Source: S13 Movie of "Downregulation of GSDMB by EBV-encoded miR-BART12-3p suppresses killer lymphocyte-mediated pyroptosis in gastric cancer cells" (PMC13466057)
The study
The authors co-culture human gastric cancer cells, with or without Epstein-Barr virus (EBV), with killer lymphocytes, and test whether the virus and one of its microRNAs, miR-BART12-3p, affect whether and how the cancer cells die.

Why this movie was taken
It is the control for a companion movie in which miR-BART12-3p is inhibited. SNU719 cells, a naturally EBV-positive gastric cancer line, were transfected with a negative control inhibitor and pre-stained with calcein AM (green; a live-cell dye retained while the membrane is intact). NK-92MI cells, a human natural killer line, were added without dye at a stated ratio of 4 per cancer cell; they appear in the grey transmitted-light image. Labels in the first frame mark "NK" and "SNU719-inhibitor NC". Single panel. Stated acquisition every 5 min; the printed clock runs from about 0 to 4 h 10 min. Scale bar 25 µm. Across such movies the authors scored swelling with membrane ballooning separately from blebbing, other death or survival.

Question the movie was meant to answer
What happens to the shape and green signal of the SNU719 cells during co-culture with NK cells, and when?

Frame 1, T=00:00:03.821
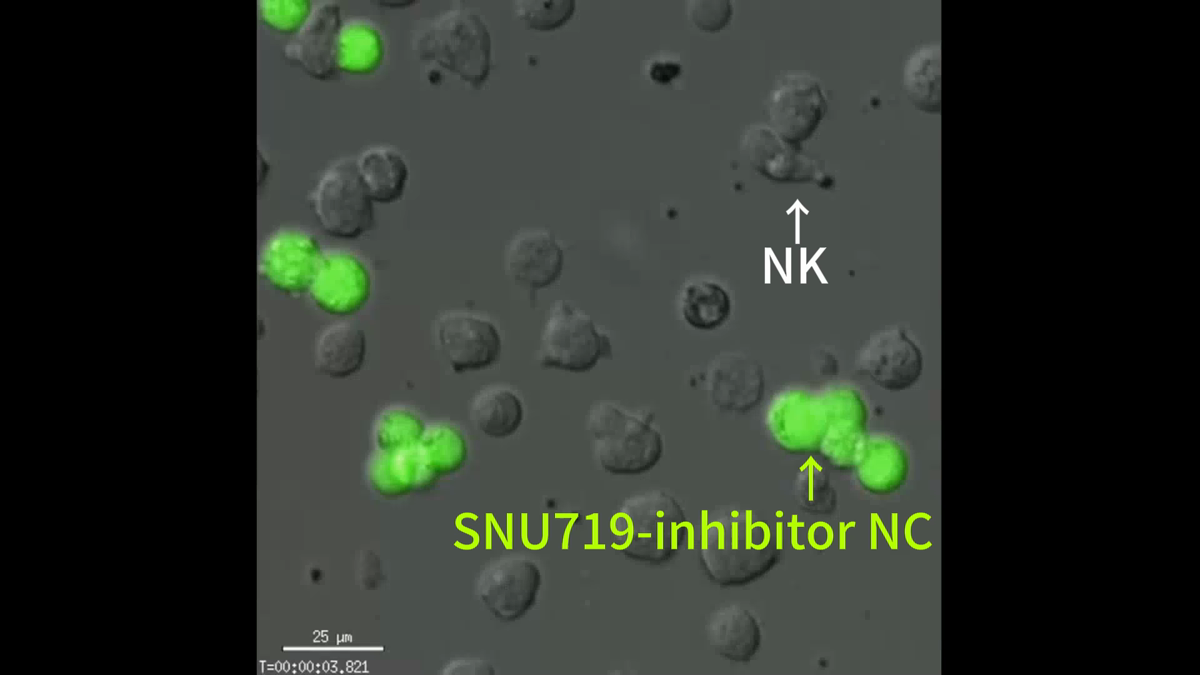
The SNU719 gastric cancer cells begin the co-culture alive and with sealed membranes. About a dozen retain calcein, which esterases trap in the cytosol, so an abrupt loss would report membrane rupture and a slow fade could be leakage or bleaching. They are rounded, roughly 14 µm across, and sit in pairs or clusters of about four, as expected of epithelial cells recently detached and still cohering. Some hold the dye evenly, while others look grainy or slightly rough-edged, so they may not all be equally healthy, but none shows a clear balloon.

The undyed NK-92MI cells, seen by transmitted-light relief, are mostly scattered singly, and several have the uneven outlines and protrusions of motile lymphocytes. NK cells normally adhere to a target, polarise their granules and release perforin and granzymes; depending on the target's death machinery, it may shrink and bleb, or swell and lyse. Only the uppermost SNU719 pair clearly has an unlabelled cell, probably NK, pressed against it; touching does not prove a killing synapse. One small, dark, vacuolated unlabelled cell is probably already unhealthy.

With the control inhibitor, miR-BART12-3p should remain active, so this movie sets the baseline: whether these EBV-positive cells survive attack, and in what form any die.

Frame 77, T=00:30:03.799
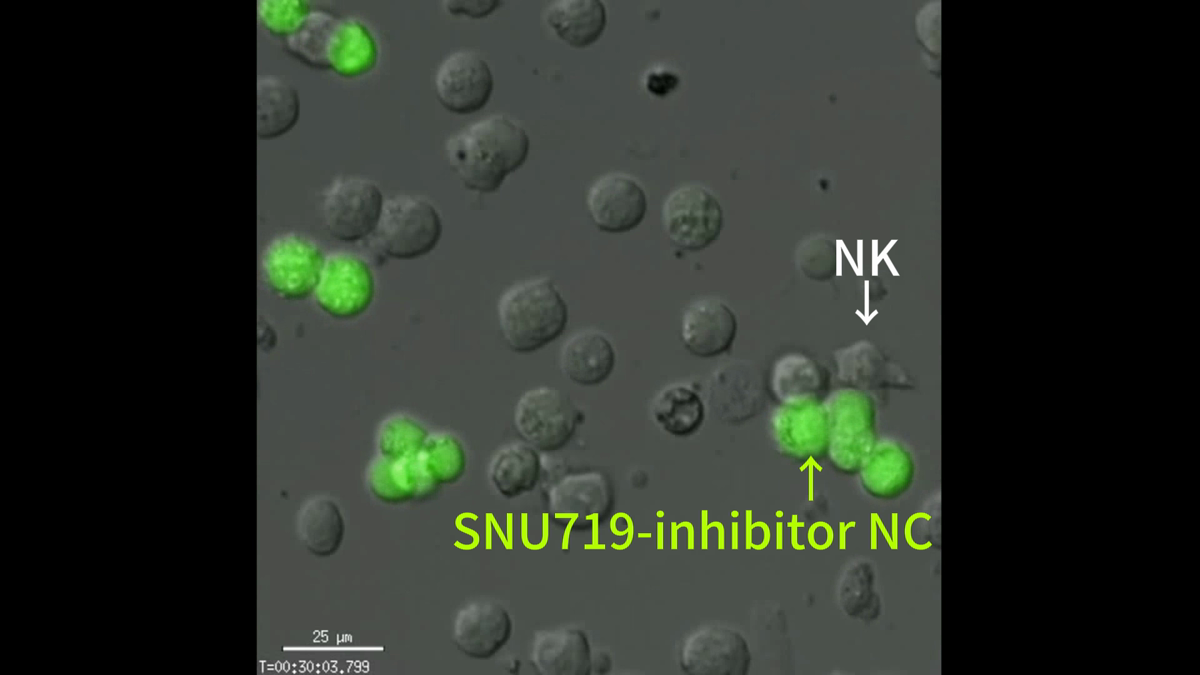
The NK-92MI cells have moved from searching to touching targets, but no SNU719 cell has visibly died in this first half hour. From 5 min, two NK cells linked by thin processes crawl slowly toward the right-hand SNU719 cluster, repeatedly changing shape. Between 25 and 30 min they reach it: one, probably the left partner, rounds up against a cancer cell, while the other stays angular, with a trailing process, beside its neighbour. In other NK systems, receptor engagement stops migration and starts synapse formation and granule polarisation; the rounding fits that, but granule release cannot be seen here.

The contacted SNU719 cells keep their calcein and show no balloon, so their membranes remain sealed. Several cells, including some without an obvious NK partner, look dimmer and grainier, suggesting bleaching or slow leakage more than rupture. At the uppermost pair, an unlabelled cell has stayed wedged between the two for the whole interval and indents or overlaps one, yet both retain dye; prolonged contact has not been quickly lytic.

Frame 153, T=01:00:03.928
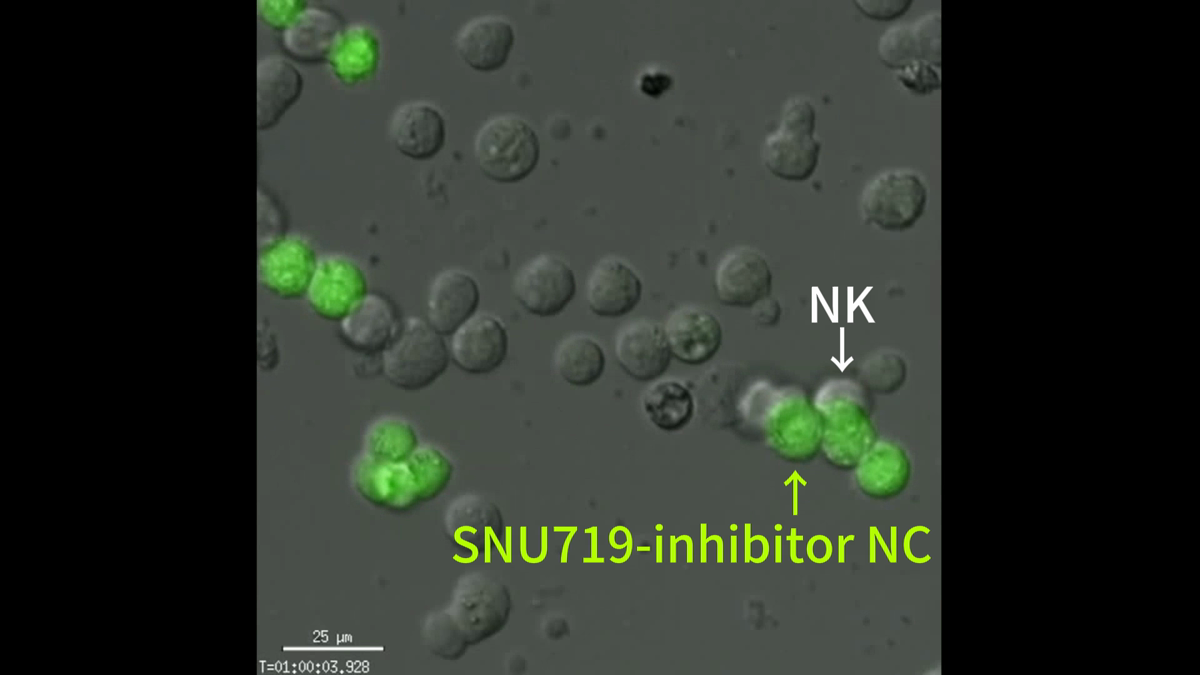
The two NK-92MI cells at the right-hand cluster now hold sustained contact with their targets, but neither has lysed one by one hour. Their behaviour differs. The labelled NK cell draws in its trailing process and rounds up on the upper of the two middle SNU719 cells by 35 min, then stays there, and by 60 min it partly overlaps its target. Its partner does the reverse: it spreads along the flank of the left cancer cell by 35 min and keeps changing shape, so its earlier rounding was not a stable stop. It may be probing or still building a synapse.

The middle cells, a smooth upper one against a grainier lower one, together look shorter by 60 min, probably because the NK cell has climbed over the upper cell. Both keep calcein without ballooning. In the uppermost pair, the cancer cell beside the wedged unlabelled cell becomes rough-edged from about 45–50 min. This could be early blebbing, but its retained dye argues against rupture. A large unlabelled cell also passes very close to the top of the lower-left cluster at 45–55 min and moves off, leaving the cancer cells smooth. Another, probably NK, reaches the left-hand pair by 55–60 min, with no visible response yet.

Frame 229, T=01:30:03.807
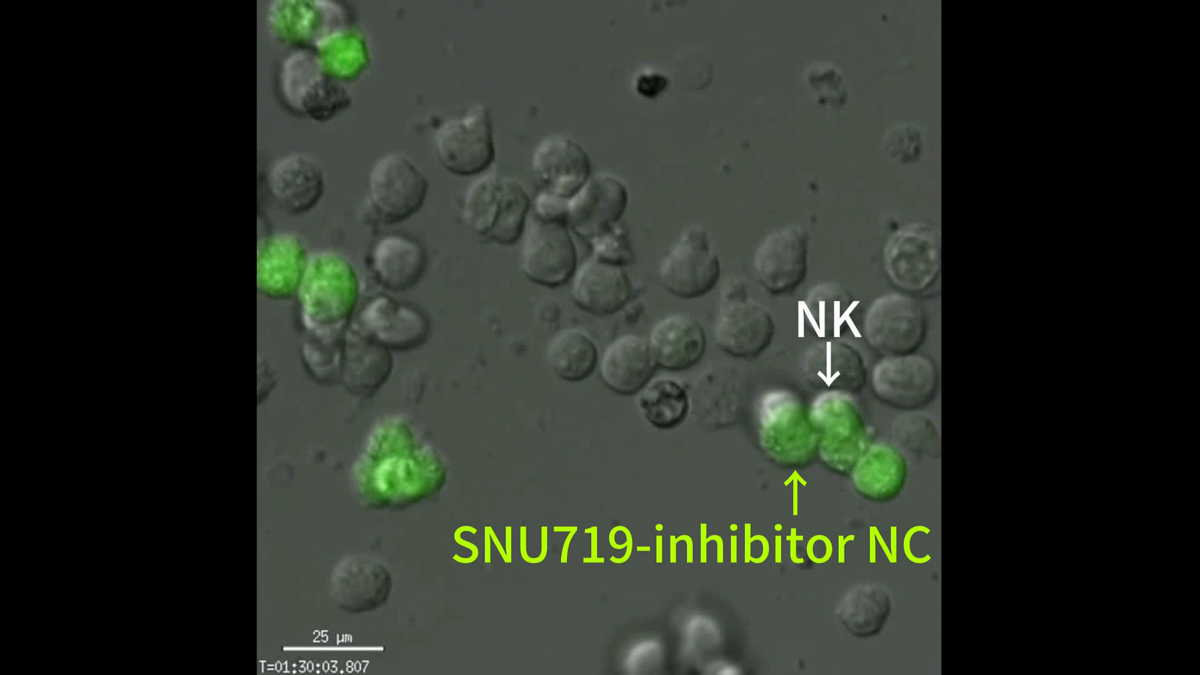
The NK-92MI cells tighten their hold, but by 90 min the SNU719 cells have still not lysed. At the right-hand cluster, the labelled NK cell stays on the upper middle cancer cell, overlapping it more, while its neighbour repeatedly extends and shortens before resting on top of the left cell. Both targets keep calcein without ballooning, so half an hour of further engagement has not breached their membranes.

At the left-hand pair, NK contact persists beneath the right cancer cell, which looks slightly longer and paler on that side by 90 min; overlap could explain this as well as early swelling. The lower-left cluster changes most. An unlabelled cell, probably NK, touches its top cell at 70 min, where the cancer cell meets it with a short point, and has let go by 75 min. From then the cluster's outline becomes finely ragged and it draws into a compact, peaked mass about a tenth smaller in area. Small blebs or surface protrusions are both possible. The timing fits a response to a brief touch, but cells that were not touched roughen too, so I cannot attribute this to killing.

Elsewhere, unlabelled cells, probably NK, form a travelling clump of about five and many grow blunt projections, consistent with active motility and mutual adhesion.

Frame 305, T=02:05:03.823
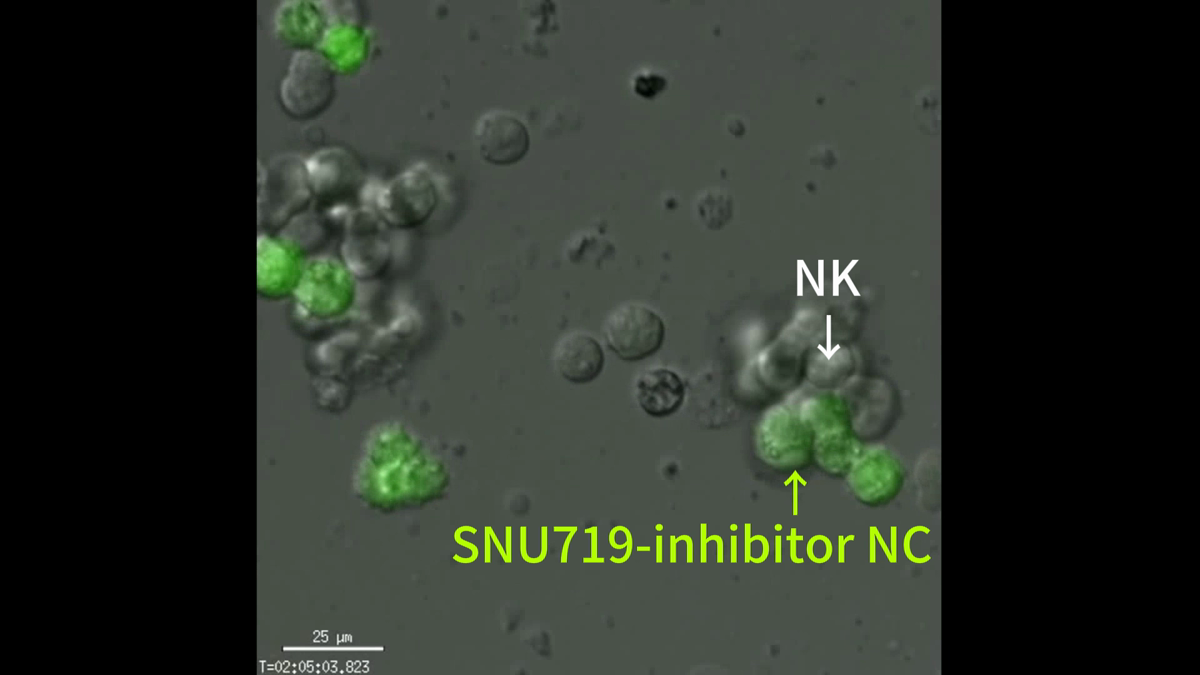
The NK-92MI cells now gather into crowds around their targets, yet the SNU719 cells have still not ruptured at 2 h 5 min. A loose row of unlabelled cells, probably NK, pulls together beside the right-hand cluster between 1:45 and 1:55, then piles up and presses onto the left and upper middle cancer cells. Meanwhile the travelling clump enlarges and reaches the left-hand pair. These groups move in opposite directions, so uniform drift cannot explain them. Mutual NK adhesion and motility probably do, perhaps helped by signals from already engaged cells.

The crowded targets retain calcein without a clear balloon. From about 1:40 the NK partner shifts toward the outer side of the upper middle SNU719 cell, so the boundary between this cell and its grainy lower neighbour shows again; neither has visibly enlarged. At the left-hand pair, the paler, elongated cancer cell is compact again, favouring overlap over swelling in my last note. The lower-left cluster remains ragged but dye-filled without an attached NK cell, so its roughness has not led to lysis.

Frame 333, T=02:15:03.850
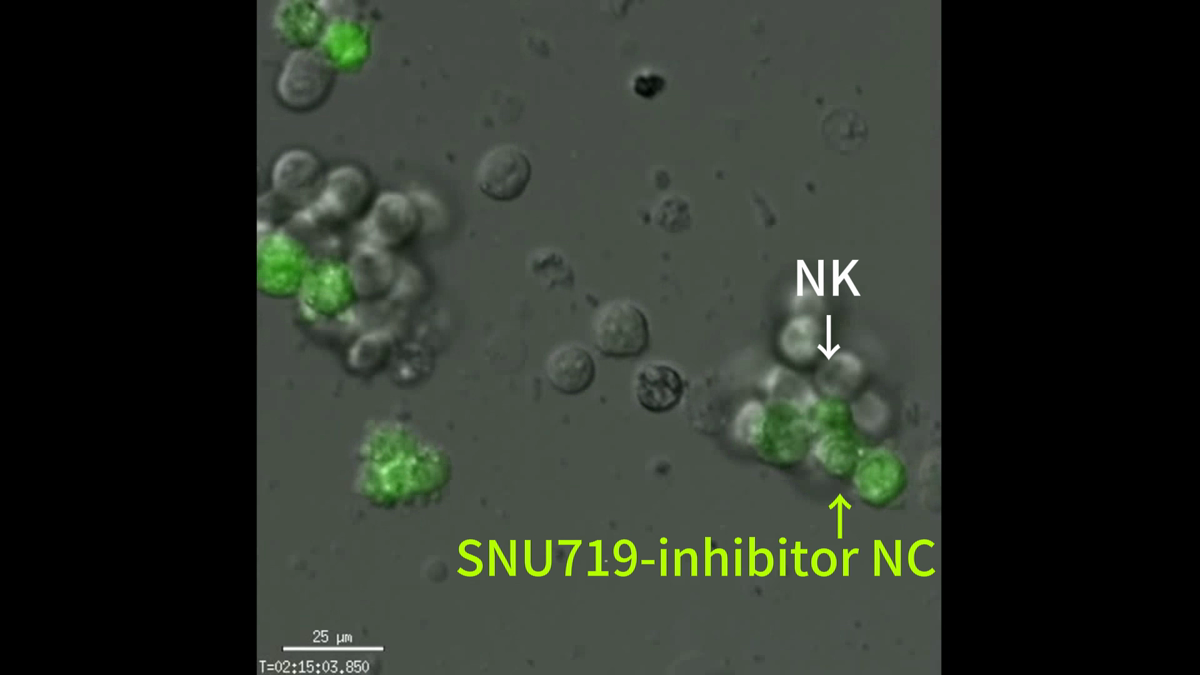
The NK-92MI cells now enclose their targets instead of simply piling against them, and the SNU719 cells are still not visibly lysed. At the right-hand cluster, the attackers separate into distinct round cells by 2:10 and rearrange by 2:15, when one sits on the outer flank of the left cancer cell and others press on it and the upper middle cell. This reshuffling suggests mobile, repeated contacts, although granule release remains unseen.

The left cancer cell looks darker and patchier by 2:15. Overlap or focus could cause this as easily as dye loss, and much calcein remains. The lower middle cell shows a paler rim, possibly early swelling or an NK cell behind it, but no clear balloon. One unlabelled cell in the crowd is faintly tinted. It can be followed back to about 0:15, when it drifted free and already carried some tint, so it did not acquire the signal from these targets; weak staining, released dye or autofluorescence is likelier.

At the left-hand pair, the right cancer cell gains small bumps beside the NK clump, perhaps blebs. The lower-left cluster is knobbier too, still without an attached NK cell, so its surface change does not need continuous contact.

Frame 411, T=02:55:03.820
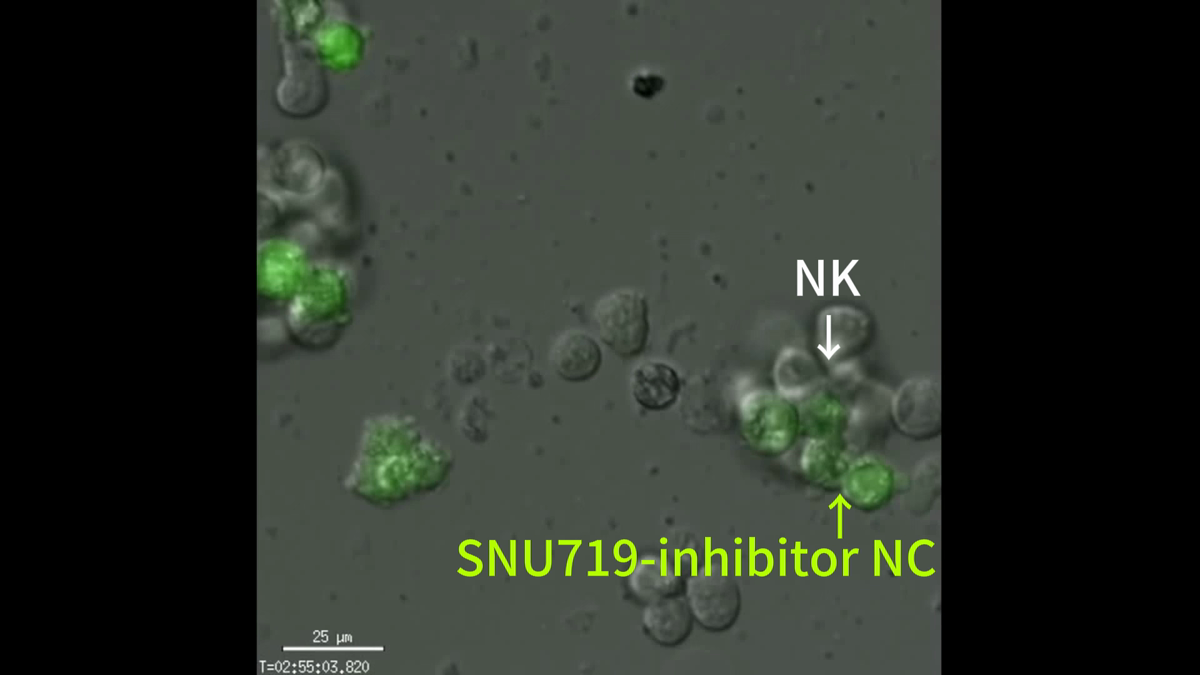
The NK-92MI cells keep breaking and remaking contact with targets that survive: no SNU719 cell has lost its calcein by 2 h 55 min. At the left-hand pair, the NK crowd withdraws from the right cancer cell's outer side by 2:30, exposing a knobbly surface. Its small bumps persist through 2:40 and 2:55 without merging into a balloon, which favours limited blebbing or membrane protrusions over swelling. NK cells again lie above and below the pair by 2:55, so detachment was not a lasting disengagement.

At the right-hand cluster, the left cancer cell looks broader at 2:20, then ring-like with a dark, patchy interior, but is compact again by 2:55. Vacuoles, an overlapping NK cell or reversible swelling could explain this; retained dye argues against rupture.

At the uppermost pair, the unlabelled cell below stretches a neck toward the targets. The lower-left cluster gains a broader, pointed base, perhaps adhesion and spreading, making its raggedness less specific to blebbing.

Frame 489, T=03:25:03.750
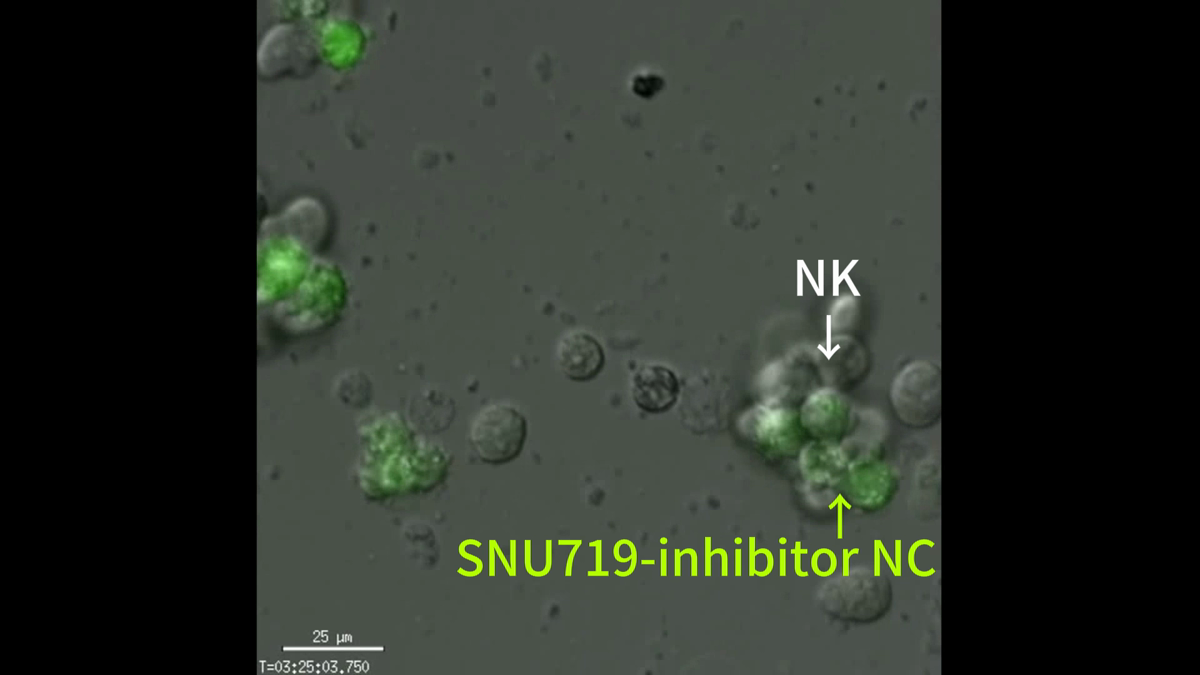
The SNU719 cells still hold calcein at 3 h 25 min, so sustained NK-92MI contact has produced surface and dye-texture changes but no visible lysis. In the right-hand cluster, the upper middle cell becomes smoothly round at 3:10–3:25 while the lower one stays grainy. The upper cell gains a clear grey rim without obvious enlargement, so rounding or an overlapping NK cell fits better than ballooning. Below the lower cell, a pale, dye-free bulge appears only at 3:25; a repositioned NK cell is likely, but a balloon is possible. The right cell, otherwise round, carries a faintly dyed knob about 3 µm across on its free flank that changes position between frames: a small bleb or adhering debris, far too small for ballooning.

At the left-hand pair, the upper NK crowd thins to one or two visible cells. The contacted cancer cell stays knobbly and is now clearly dimmer than its smooth partner, although both share the same illumination. Bleaching alone should dim both alike, so slow dye leakage from the attacked cell is a reasonable guess.

The lower-left cluster loses its pointed base and becomes more lobed, weakening my suggestion of spreading. An unlabelled cell, probably NK, approaches it but has not touched it.

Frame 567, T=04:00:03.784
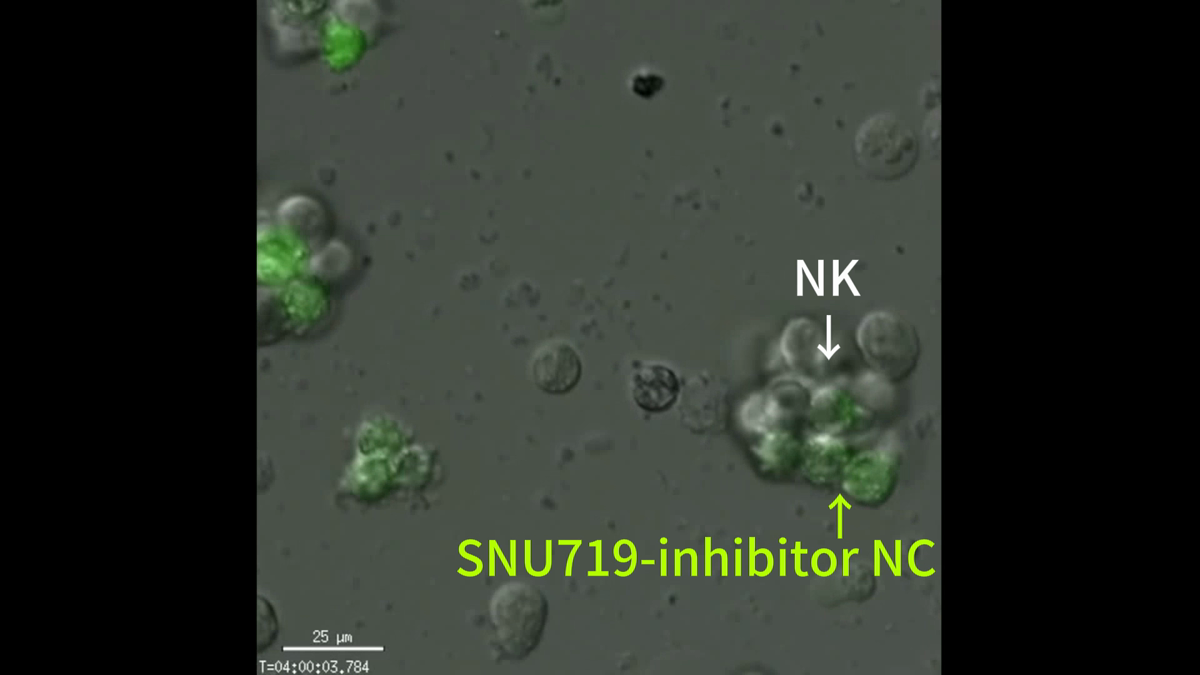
The upper SNU719 cell of the right-hand cluster is the first target to show an abrupt, lasting change under NK-92MI attack. It is round and dyed until 3:30, becomes narrow and irregular at 3:35 as NK cells rearrange and the left cancer cell is shifted down beside the lower one, and from 3:40 to 4:00 its calcein is confined to a small patch within or beside a mostly grey round profile. Partial dye loss or cell shrinkage could explain this, but so could an overlying NK cell hiding most of it. I see no balloon, and the remaining dye argues against complete lysis. The pale bulge under the lower cell has largely gone by 3:30, making a passing NK cell likelier than a balloon. The other three cells keep calcein, although the left and lower ones are rougher and grainier.

At the left-hand pair, the NK-contacted right cell contracts: about 14 µm across before attack, it is a compact, dimmer ball of about 11 µm by 3:55–4:00, after more than an hour of surface bumps. Shrinkage with blebs and retained dye resembles apoptosis more than swelling lysis, but no caspase signal tests that. Its partner stays large and bright.

The NK cell approaching the lower-left cluster moves away without visible contact; the cluster extends fine protrusions at 3:40–3:45, then contracts into three dimmer lobes.

